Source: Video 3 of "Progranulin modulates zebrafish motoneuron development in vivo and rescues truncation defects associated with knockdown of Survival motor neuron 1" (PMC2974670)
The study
The authors ask what the secreted growth factor progranulin does in spinal cord motoneuron development in zebrafish embryos. They lower progranulin-A with antisense morpholinos or raise it by injecting mRNA at the 1- to 2-cell stage, examine the motor axons in fixed embryos, and test touch response and swimming in live ones.

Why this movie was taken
It is the wild-type reference at 72 hours post fertilization (hpf) for the touch-evoked swimming test; similar movies were taken at 48 hpf and of progranulin-A morpholino embryos. A single live wild-type animal is filmed in one panel, in what appears to be ordinary transmitted light, against a plain yellow-brown background. There is no fluorescent marker, so the colours report no molecule. The file has 272 frames of 640 by 480 pixels. No clock or scale bar is visible in the frames supplied, and the frame interval, magnification and moment of touch are not stated.

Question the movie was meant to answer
How does a wild-type zebrafish at 72 hpf behave when it is touched, as a baseline for comparison with treated embryos?

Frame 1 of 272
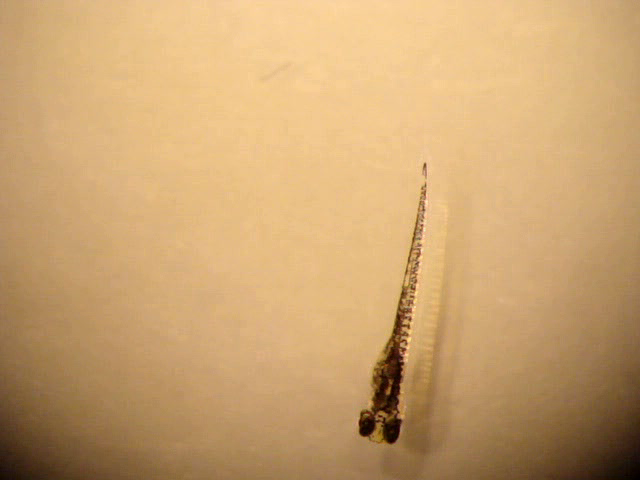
The system is a touch-to-swim circuit in a wild-type zebrafish hatched out of its chorion at 72 hpf. From other work, touch on the head excites trigeminal neurons, while touch on the trunk or tail excites Rohon-Beard cells, with dorsal root ganglion neurons beginning to take over around this age. These drive hindbrain reticulospinal neurons, including the Mauthner cells, and spinal interneurons. Motoneurons then release acetylcholine onto the segmented axial muscle, producing a strong bend away from the stimulus, followed by swimming as left and right sides contract alternately. The test probes the whole chain, including the motor axons whose growth may depend on progranulin-A; this animal sets the normal standard. A weak response could also come from sensory, synaptic or muscle defects.

The larva now appears to be at rest: its trunk and tail lie almost straight and sharply resolved to the tail tip, with no bend to suggest one side is contracting, though a single frame cannot prove stillness. Both pigmented eyes show at the head, and melanophores run in rows along the trunk and tail, fitting a well-developed animal. Melanin supplies most of the contrast, so neurons and muscle activity can only be inferred from posture. No probe is visible, so the stimulus has probably not yet arrived.

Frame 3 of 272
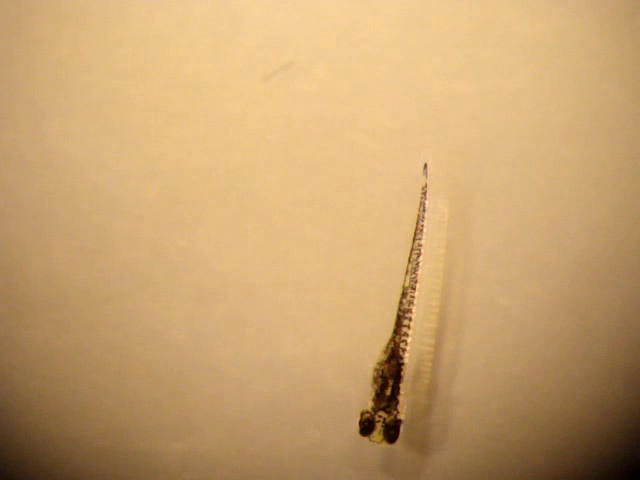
The larva stays at rest: its eyes, trunk and tail tip hold the same positions and its body axis is equally straight in both frames, which supports the earlier reading of stillness, at least over this short interval. The spinal swimming circuit is probably not driving the axial muscle, since even one swim cycle would normally shift the tail or the body. The frames cannot tell whether motoneurons are fully silent or firing too weakly to bend the trunk.

Quiet is expected here. In other work, the spontaneous coiling of the first day has faded long before 72 hpf, and unstimulated larvae of this age stay mostly inactive, so a touch response stands out against little background movement. No probe is in view, and nothing indicates that touch has occurred, so this stillness is baseline rather than a failure to respond.

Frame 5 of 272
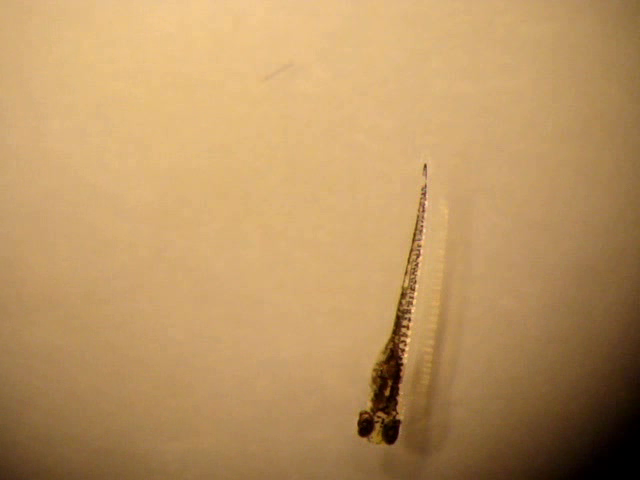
The larva remains at rest, and its swimming circuit still shows no motor output. The trunk stays straight, the tail tip holds its place and the eyes move no more than slight camera movement could explain, with no bend in any frame of the interval.

The one change is in the lighting: the field darkens on the side the larva's shadow falls, including areas far from the animal, so this is not a change in its pigment. The cause may be a camera shift or the experimenter's hand or tool approaching, but no probe is visible. In other work, startle to sudden dimming is only just emerging around 72 hpf as retinal connections mature, so the lack of movement here is unsurprising and says little about vision. Touch-evoked swimming depends on a separate somatosensory input, which these frames have not yet tested.

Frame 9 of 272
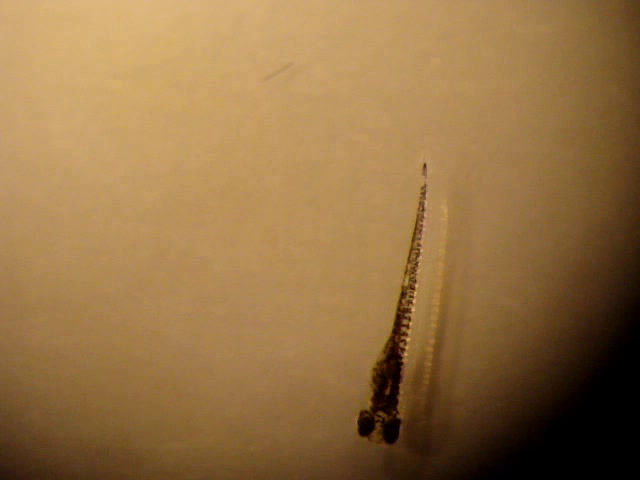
The larva is still at rest, with no visible output from its swimming circuit: the eyes, straight trunk and tail tip keep their positions in every frame, with no bend or tail beat. The dark area beyond the head has deepened and spread inward, so the dimming is sustained rather than a flicker. It probably comes from the experimenter's hand or tool blocking the light, though no probe can be seen. The larva does not react, but this cannot separate immature visual startle from a dimming too gradual or too weak at the eye to trigger it.

Both eyes stay visible on either side of the head, so the larva is not lying flat on its side and holds this orientation without visible swimming. In other work, balance at this age relies on the utricle of the inner ear, before the swim bladder inflates; here, support from the dish could also contribute. The touch circuit remains untested.

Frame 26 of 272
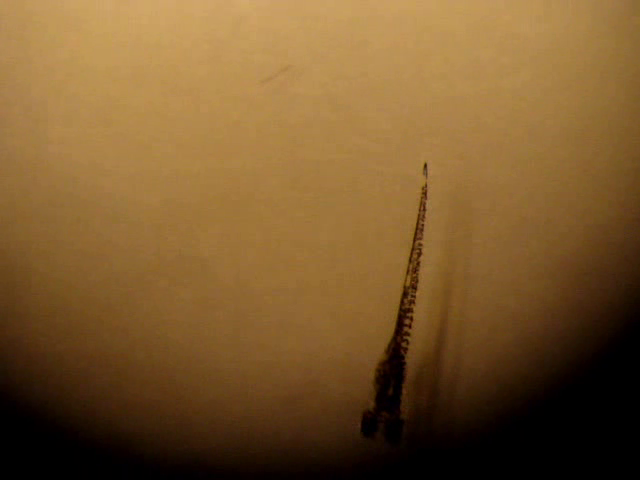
The larva remains at rest, with no detectable output from its swimming circuit: through the whole interval the trunk stays straight, the tail tip holds its place, and the head shifts only slightly, with no bend or tail beat. This longer quiet stretch strengthens the baseline. Spinal motoneurons are probably not being recruited into a swim bout, although weak firing, or small eye and fin movements, would be missed here.

The head now looks darker and its eyes less distinct because the dark border has reached it, not because melanin has increased or spread. That border now forms a smooth arc around the field, which fits a misaligned camera and eyepiece better than the hand or tool I suggested earlier. The light reaching the retina may therefore not have changed, so the lack of movement cannot be read as a failed visual startle. No probe is visible, and the touch pathway is still untested.

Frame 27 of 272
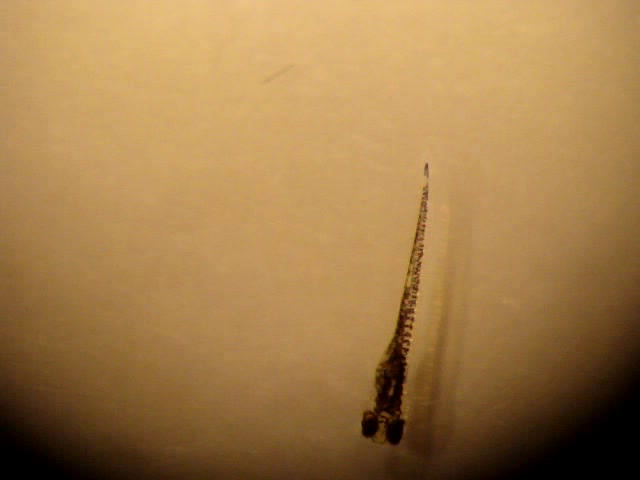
The larva stays at rest through this single-frame step, with no sign of motor output: its eyes, straight trunk and tail tip hold their places, so the axial muscle is not bending the body to either side. What changes is the light. The dark border draws back and the whole field brightens, so both eyes and the clear tissue between them show distinctly again.

This quick recovery supports the earlier reading that the head's darkening was optical. In other work, melanophores take minutes to gather or spread their melanin granules, far too slow for one video frame if the movie plays near real time. The brightening probably comes from the camera being realigned or its exposure adjusting. If the larva's own light did rise, one frame may be too short to show a visual response. No probe is visible, so the touch circuit is still untested.

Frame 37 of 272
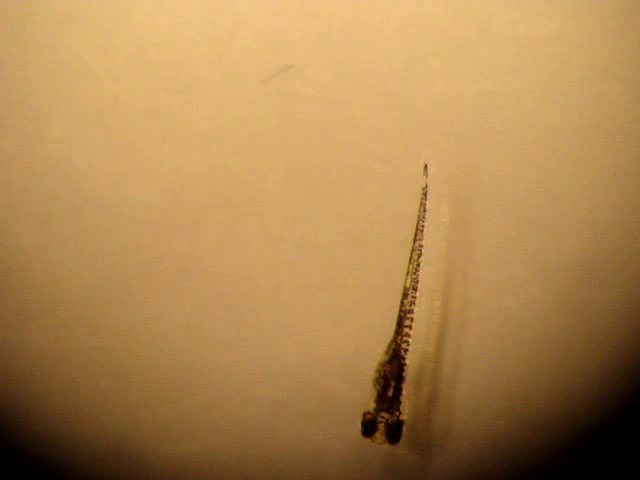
The larva stays at rest, and its swimming circuit still produces no visible output: trunk and tail remain straight, and the eyes and tail tip hold their places with no beat in any frame. The brighter lighting persists with no delayed reaction, which extends the single-frame check made before. If the light at the eye did rise, it evoked no visible swimming, but the change may have been only in the camera, so vision remains untested.

The larva's shadow also keeps the same separation from its body, so the animal is neither rising nor sinking noticeably. In other work, larvae without an inflated swim bladder are denser than water and sink when they stop swimming. This one is therefore probably resting on the dish, with the shadow cast on a surface below, and needs no motor effort to hold its depth. No probe is visible, so this is still unstimulated baseline.

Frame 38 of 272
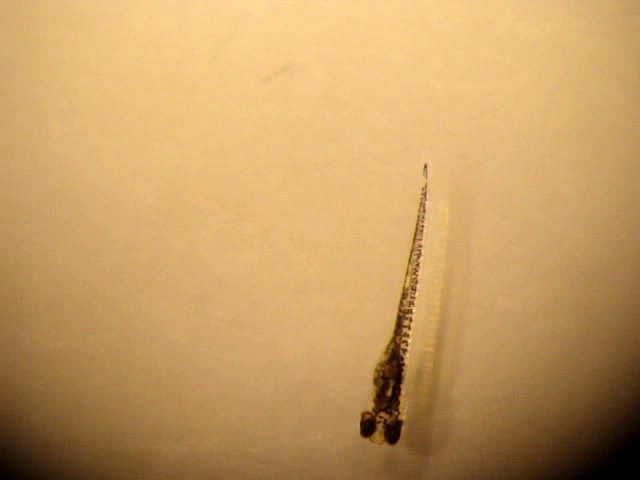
The larva stays at rest through this single-frame step, with no sign that its motoneurons are driving the axial muscle. Its eyes and tail tip hold their places, and the regularly spaced melanophore marks along the trunk keep the same arrangement. If the myotomes on one side were shortening strongly, the trunk would curve and the marks on that side would crowd together. Contractions too weak to bend the body would still be missed.

The field brightens again in one step, and the eyes and trunk pigment look paler together with the empty background. This is therefore not melanin granules gathering inside melanophores. A second abrupt step makes automatic camera exposure a likelier cause than a real rise in light, so it should not be read as a visual stimulus. No probe is visible, and the touch circuit remains untested.

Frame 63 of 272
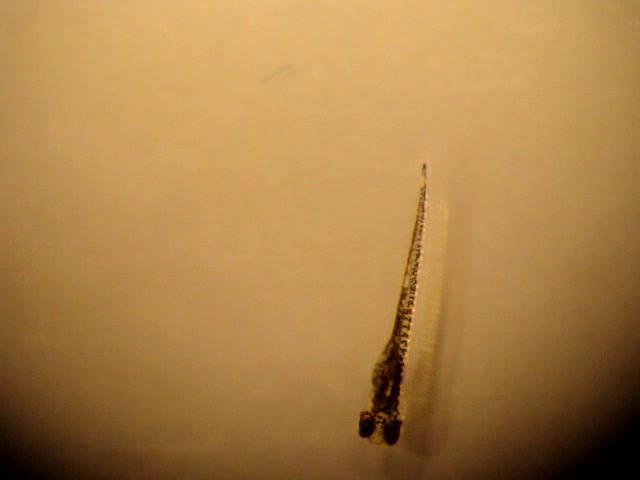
The larva stays at rest, and its swimming circuit gives no visible output across this longer stretch. The trunk and tail remain straight, and the eyes and tail tip hold their places apart from a tiny shift that the background seems to share, so it is probably camera movement rather than swimming or drift. A swim bout would probably have left the body displaced or turned, but a twitch that returned it to the same posture between the frames seen could be missed.

Nearly a quarter of the movie has now passed without a bout. This fits other work in which early larvae swim spontaneously only in infrequent bouts, with the locomotor network ready but mostly waiting for sensory drive. Stillness alone cannot show that readiness; only the response to touch can. The field dims gradually, animal and background together, so neither a pigment change nor a visual test can be inferred. No probe is visible.

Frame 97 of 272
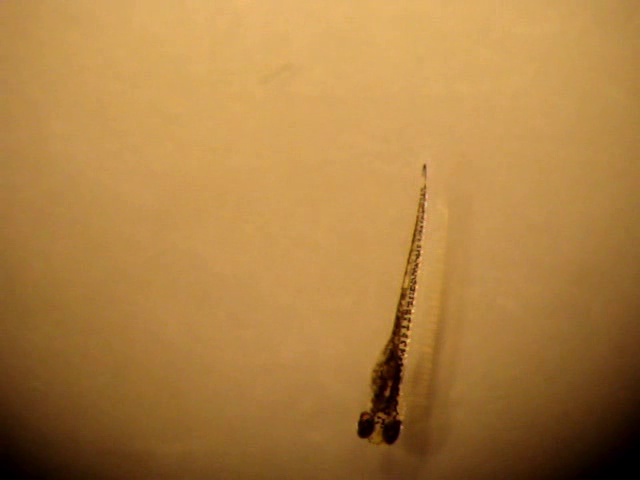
The larva stays at rest, and its swimming circuit again gives no visible output: the trunk stays straight, the tail tip holds its place, and the eyes shift no more than the small frame-to-frame jitter seen before. Over a third of the movie has now passed without a visible bout, although a brief twitch between the frames seen could still be missed.

The animal also keeps the same heading and the same separation from its shadow, so neither slow drift nor sinking is apparent, which again fits a larva resting on the dish. The motoneurons are probably below the level of drive needed for a swim bout, but quiet of this kind would look the same in a healthy larva and in one unable to respond. The remaining changes in shading affect the surroundings rather than the larva's pigment. No probe is visible, so the touch circuit is still untested.

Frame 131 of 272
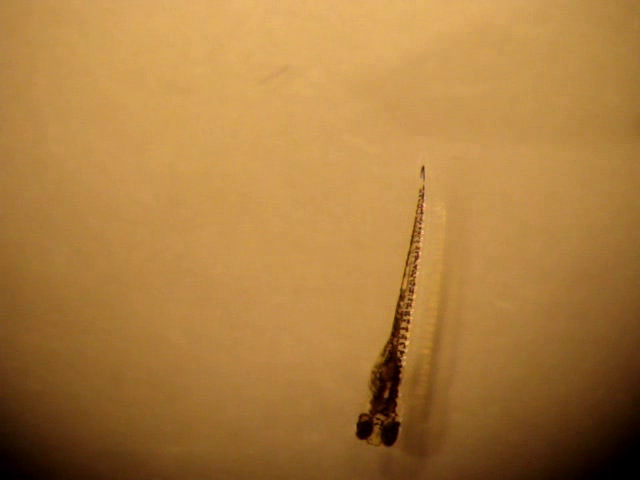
The larva is still at rest, but its touch circuit may be about to be tested. A blurred, wedge-shaped shadow, absent until about frame 117, enters on the side where the larva's own shadow falls. It advances in steps, lying beside the tail around frames 128 to 130 and just beyond the tail at 131. A darker blurred object shows briefly at the field's margin beyond the tail while the wedge is beside it. The pair moves together and looks unlike the earlier smooth dark border, so they are probably the experimenter's probe, still out of focus above the larva, and its shadow.

The trunk stays straight and the tail tip does not bend or retreat, so nothing suggests that skin sensory endings have been pressed. If contact comes at the tail, Rohon-Beard or dorsal root ganglion neurons would probably carry the signal, rather than trigeminal neurons. In other work, lateral line hair cells can already sense water flow around this age. Any disturbance from the approach has evoked no visible swimming, but its strength at the larva is unknown.

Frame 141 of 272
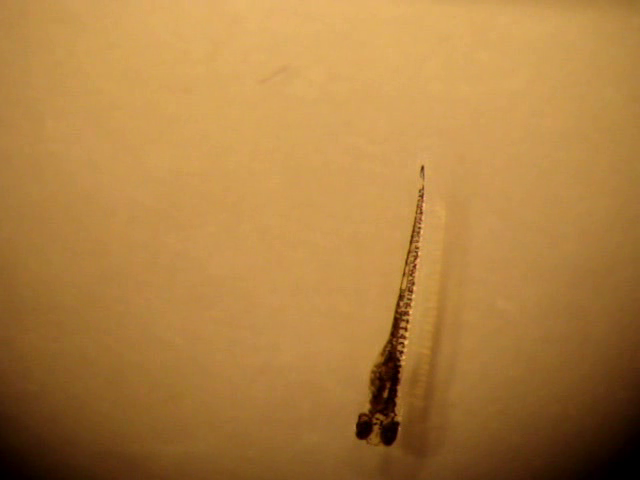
The larva stays at rest, and its swimming circuit has still not been called on: the blurred shadow sweeps on past the tail and then withdraws without the tail tip bending, retreating or shifting. A smaller, darker object shows at the field's edge around frames 132 to 136, probably part of the probe itself. By frame 138 only a trace of shadow remains at the margin farthest from the head. The experimenter is probably repositioning the tool, so this looks like an aborted approach rather than a touch that failed to evoke swimming.

The absence of a bend fits skin sensory endings that were never pressed. In other work, Rohon-Beard cells respond to direct skin contact, and Mauthner-driven escapes begin within tens of milliseconds. A response to contact would therefore probably have begun already if the movie plays near real time. A moving shadow and any water movement from the tool evoked no visible swimming, but neither was controlled, so vision and the lateral line remain untested.

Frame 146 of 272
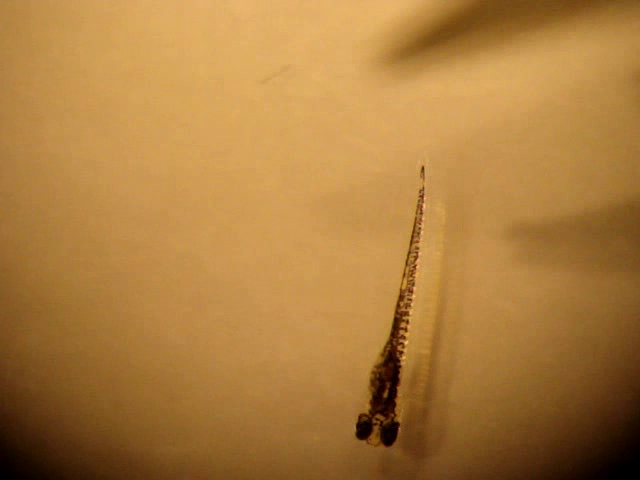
The larva stays at rest as the tool returns, and its touch circuit is still untested: the trunk stays straight and the tail tip neither bends nor retreats. A wedge-shaped shadow reaches the tail tip by frame 143 and barely changes through frame 145, while a darker object is just entering at the field's margin beyond the tail. At frame 146 that object, probably the probe, comes clearly into view as a blurred taper, and the paler wedges move to lie alongside the tail and hind trunk. This supports reading the earlier wedge as the probe's shadow, so its meeting the tail was probably not contact, and the missing response is not a sensory or motor failure.

The blurred probe is probably still above the larva's focal plane, leaving Rohon-Beard and dorsal root ganglion endings in the skin unpressed. Any water movement it causes evokes no visible swimming, but the strength reaching the lateral line is unknown. The tail-side approach makes trunk or tail sensory neurons the likeliest entry point if contact follows.

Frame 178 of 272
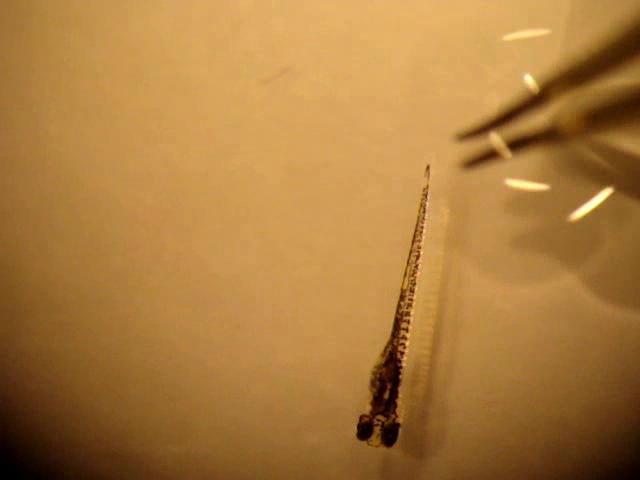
The larva still produces no swim bout, but the tool, now clearly a pair of forceps, has come within a short distance of its tail. The forceps leave the field around frame 151, reappear at its edge by about 154 and then close in, growing sharper as they near the larva's focal plane. Rounded shadows and bright glints around them from frame 167 suggest they have broken the water surface.

Between frames 173 and 174, as the forceps jump closer, the tail tip shifts toward them by less than 1% of body length and holds there through 178, while the head and background stay almost fixed. The trunk remains straight and no alternating beat follows, so this is probably a passive swing in water moved by the tool, though weak muscle contraction cannot be excluded. In other work, touch-driven turns go away from the stimulated side, and turns are smaller when more posterior Rohon-Beard cells are excited (PMC4904276), so direction argues against an escape more than size does. A clear gap remains at the tail, so Rohon-Beard and dorsal root ganglion endings have probably not been pressed. Flow strong enough to nudge the tail may have reached lateral line hair cells, yet evoked no visible swimming.

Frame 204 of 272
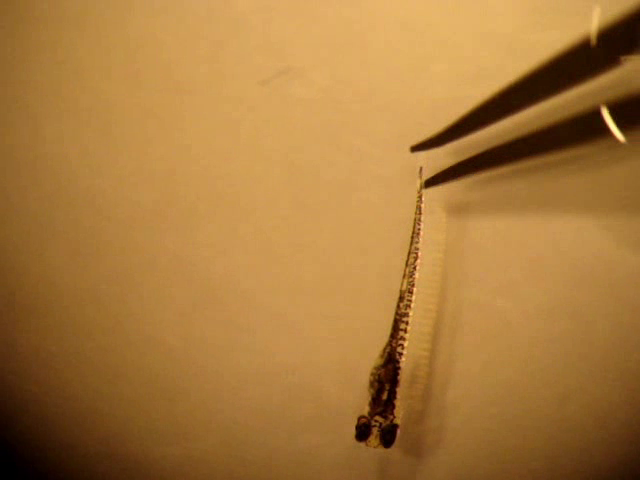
The larva's touch circuit is probably now receiving its first direct stimulus, but no swim bout has begun. The forceps draw back after about frame 181, close in again beside the tail by 197 with a small gap left, pull away by 201, and then return. At frame 203 one prong lies almost against the side of the tail just ahead of its tip, and by 204 it meets it. The prong is as sharp as the larva and its shadow lies at a similar offset, so both are probably at the same depth and this is more than visual overlap.

The tail end sways slightly toward the forceps at 179, by about 1% of body length, and less in the later passes. The trunk stays nearly straight and no beat follows, which fits tool-driven water rather than swimming. Between 203 and 204 the tail end shifts the other way, away from the prong and in step with it, while the head and trunk barely move. That local shift fits a passive push, although the start of a muscle-driven bend cannot be excluded. Rohon-Beard or dorsal root ganglion endings, which also supply the transparent fin fold, are probably being pressed. The missing escape may mean only that contact is just starting, so it is not yet a failed response.

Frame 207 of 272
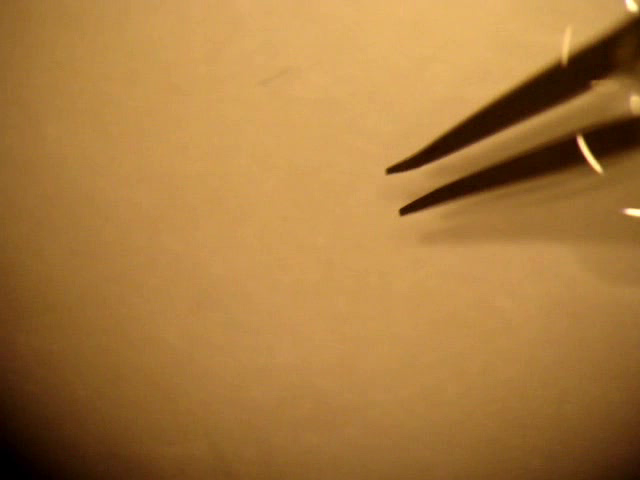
The larva has escaped: its touch circuit has fired, and the motor output has carried the whole animal out of view. Frames 205 and 206 only repeat the image at 204, with larva, forceps and glints all unmoved, so 204 and 207 are probably successive recorded images. In one the prong rests against the tail; in the next both body and shadow are gone. The escape therefore followed visible contact within a single recording step. Either that first contact or a firmer push as the prong advanced through the tail's former position could have brought trunk or tail sensory endings to threshold, and nothing here shows that the first contact was too gentle.

Clearing the field needed about one body length of travel, while the forceps moved only about an eighth of that, so active swimming is far likelier than passive displacement. Sensory neurons, motoneurons and axial muscle must therefore be working together. The bend, tail beats and direction fell between images. Mauthner involvement remains a guess; in other work, touch engages the Mauthner cell or related neurons depending on age and skin site (PMC6449028). With the recording interval unknown, latency and speed cannot be measured.

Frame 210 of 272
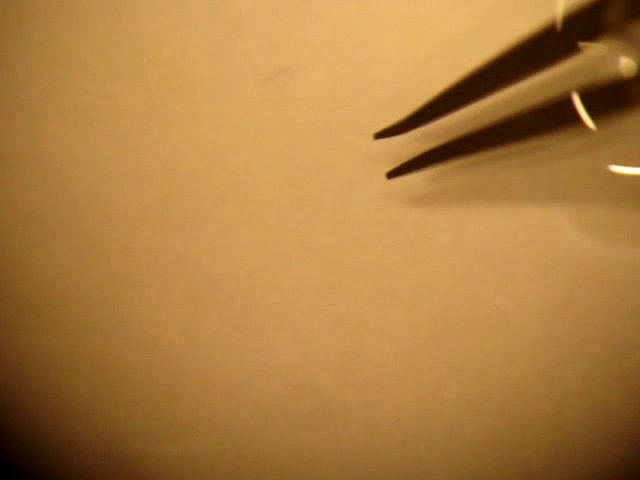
The larva has not come back into view, so its touch response was a lasting displacement rather than a flinch that returned it to its resting place. Neither body nor shadow appears in any frame of this interval. The gap between the prongs is empty, so the forceps are not holding the animal, which supports the earlier reading that its own axial muscle carried it away. A faint background mark holds its place while the forceps shift sideways, so the field itself is not moving over this interval.

In other work, an escape at this age opens with a strong bend and continues as left-right tail beats, driven by alternating motoneuron activity in the spinal cord, before the larva coasts to rest. This larva may still be swimming or may already have stopped outside the field. Bout duration, total distance and tail-beat pattern therefore cannot be judged, and its absence shows only that the response was large enough to clear the field.

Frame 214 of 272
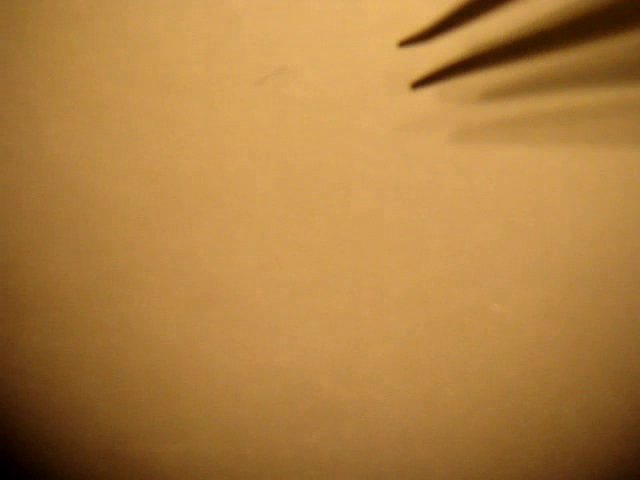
The larva stays out of view through all of these frames, so its escape still stands as a lasting relocation and its circuit gives no new readout. The forceps now back away and probably lift off the dish: their shadows spread further from the prongs by frame 214 and the glints around them are gone. The faint background mark keeps its place, so the field has not been moved to follow the animal. The experimenter has probably finished this touch, and any swimming the larva is still doing is no longer being provoked by the tool.

Frames 210 and 211 look identical, as do 212 and 213, which strengthens the earlier suspicion of repeated frames. The true sampling is therefore coarser than the frame count suggests. In other work, an escape bend takes only some tens of milliseconds, so the bend and first tail beats could easily have fallen between distinct images. Their absence says nothing about how the motoneurons or muscle performed.

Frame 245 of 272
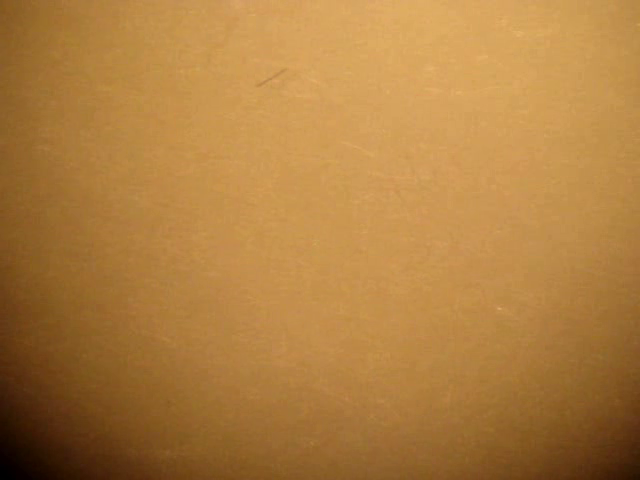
The larva has still not returned to its resting place, so its touch response remains a lasting relocation. Neither body nor shadow appears in any frame seen here, and the dark background mark keeps its place, so the field has not been moved to follow it. In other work, touch-evoked swimming at this age ends on its own within seconds and larvae do not home to where they were touched. This one has therefore probably stopped elsewhere in the dish, its motoneurons quiet again, though the frames cannot show it.

Bright streaks near frame 219, then an empty field by 224, suggest the forceps left the water then, so their stimulus has ended. Scratches sharpen from about frame 235 as focus shifts to a different plane from the one that held larva and forceps. This fits my reading that the shadow fell on a lower surface, but does not settle whether the larva rested on the dish floor.

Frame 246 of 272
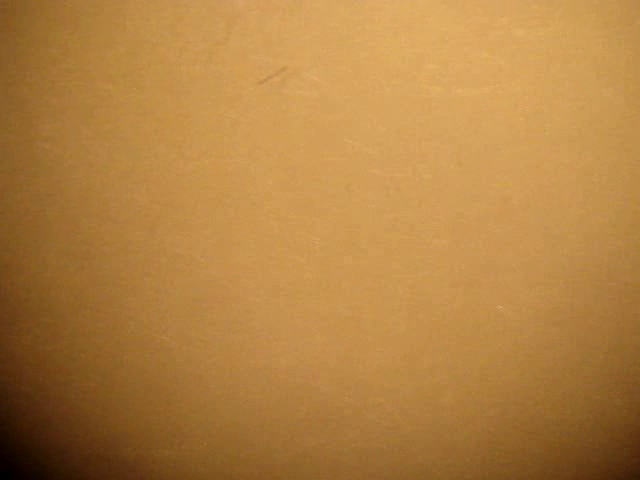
The larva remains out of view through this single-frame step, so its circuit gives no new readout and the escape still stands as a lasting relocation. No body or shadow enters the field. The slight brightening and softening of the background scratches are no larger than earlier exposure and focus shifts, and they do not indicate an animal passing through.

Defocus is unlikely to be hiding the larva. Melanin makes its eyes dense enough that, even blurred, they should leave a dark smudge, and none appears while fine scratches can still be seen. The animal has therefore most likely stayed wherever its swim bout carried it. Whether its motoneurons are now silent or driving further swimming elsewhere cannot be judged from an empty field.

